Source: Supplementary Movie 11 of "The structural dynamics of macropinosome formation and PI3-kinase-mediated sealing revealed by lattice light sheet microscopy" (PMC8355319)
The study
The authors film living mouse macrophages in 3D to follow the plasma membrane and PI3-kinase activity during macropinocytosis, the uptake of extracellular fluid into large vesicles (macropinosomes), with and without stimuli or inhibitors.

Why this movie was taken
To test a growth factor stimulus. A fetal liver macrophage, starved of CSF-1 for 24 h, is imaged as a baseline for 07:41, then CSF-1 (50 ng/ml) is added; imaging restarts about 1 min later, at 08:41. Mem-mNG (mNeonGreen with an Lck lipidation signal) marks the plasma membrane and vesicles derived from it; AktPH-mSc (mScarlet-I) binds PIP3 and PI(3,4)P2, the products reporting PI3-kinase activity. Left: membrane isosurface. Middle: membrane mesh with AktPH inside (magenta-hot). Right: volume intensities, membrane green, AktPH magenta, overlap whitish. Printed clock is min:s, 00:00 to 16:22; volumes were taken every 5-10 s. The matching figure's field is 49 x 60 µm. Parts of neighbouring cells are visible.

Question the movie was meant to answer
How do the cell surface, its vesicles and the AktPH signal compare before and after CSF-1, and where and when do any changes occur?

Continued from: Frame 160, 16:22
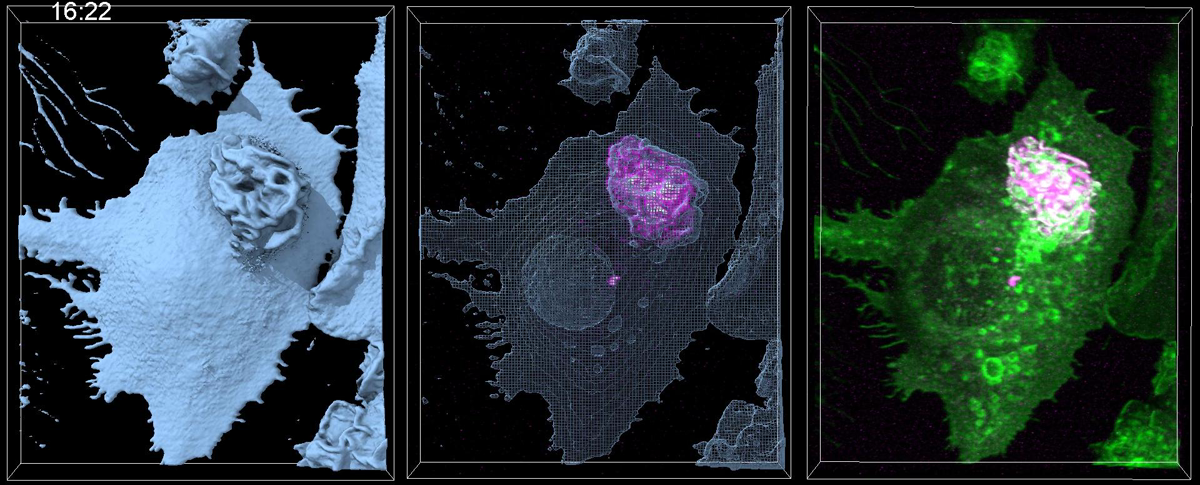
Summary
Macrophages fold actin-driven ruffles into cups that can seal fluid into macropinosomes; PIP3 generally supports closure and is then lost. Before CSF-1 (00:00–07:41), this starved cell kept PI3-kinase products in a few separate ruffling patches along the margin and over the nucleus. Sites faded and restarted over a minute or so. Many folds collapsed, but several left macropinosomes: on the flank, a ring about 4 µm across lost its AktPH between about 02:50 and 03:35 while keeping Mem-mNG, and two such vesicles fused by 06:01. By 08:41, about a minute after CSF-1, AktPH-lined folds ran around most of the margin and covered the nucleus. By about 09:30 they had linked into a circular ruffle, roughly 30 by 50 µm. The ruffle narrowed first, then shortened from both ends, leaving smooth, AktPH-poor membrane and small vesicles behind. By 16:22 it was a compact, AktPH-rich knot about 16 µm long. The pattern resembles a travelling actin ring around a PIP3-rich domain, but actin was not imaged. The moment of sealing was never resolved.

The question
The movie answers this largely for surface and AktPH. They changed from separate patches (00:00, 05:18), to near-continuous marginal and dorsal ruffling (08:41), to an inward-moving ring bounding an AktPH-rich domain (11:29), to one knot (16:22). The AktPH-rich area fell from about 970 µm² at 10:27 to roughly 140 µm². The vesicle answer is partial. Macropinosomes formed and fused without CSF-1. After it, one small vesicle left by the ring carried two AktPH pulses (12:00–13:34) while its Mem-mNG persisted, and two large vesicles fused at 09:37–09:43. Extra uptake was not shown. Baseline activity was substantial, so the change lies in extent and organisation more than in presence. The one-minute gap and lack of mock addition leave cause open. The study's brightfield field after CSF-1 shows many cells contracting circular ruffles, and some then hold large bright vacuoles, so the pattern is not peculiar to this cell.

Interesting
First, PI3-kinase products stay inside the ring although CSF-1 presumably bathes the whole cell. AktPH over the nucleus fell well below its starved level once the wall had passed, with similar Mem-mNG, so thickness is not the main reason; the domain probably also draws in free probe. Circular ruffles are reported to restrict membrane diffusion and amplify signalling inside (PMC4179697), and contracting fronts can come from bistable actin dynamics (PMC5481797). Photobleaching the probe across the wall, with a volume marker, would separate these ideas.

Second, the vacated membrane, including former baseline sites, stays smooth to 16:22. It may be refractory, through receptor internalisation or phosphatases, or the knot may monopolise actin or membrane. I am moderately sure of the quiet, not its cause. Longer imaging, a second CSF-1 dose and labelled receptor would help.

Third, PI3-kinase products return to a small vesicle after first fading, and a spot beside the knot pulses too. Perhaps PI3-kinase acts again after sealing, or the vesicle meets a second source of lipid. The pulses are clear; sealing is inferred. The ring itself ends as a many-pitted knot, which may fragment into several macropinosomes or collapse. Fluid-phase dextran given with CSF-1, then washed out, would distinguish sealed from open compartments.

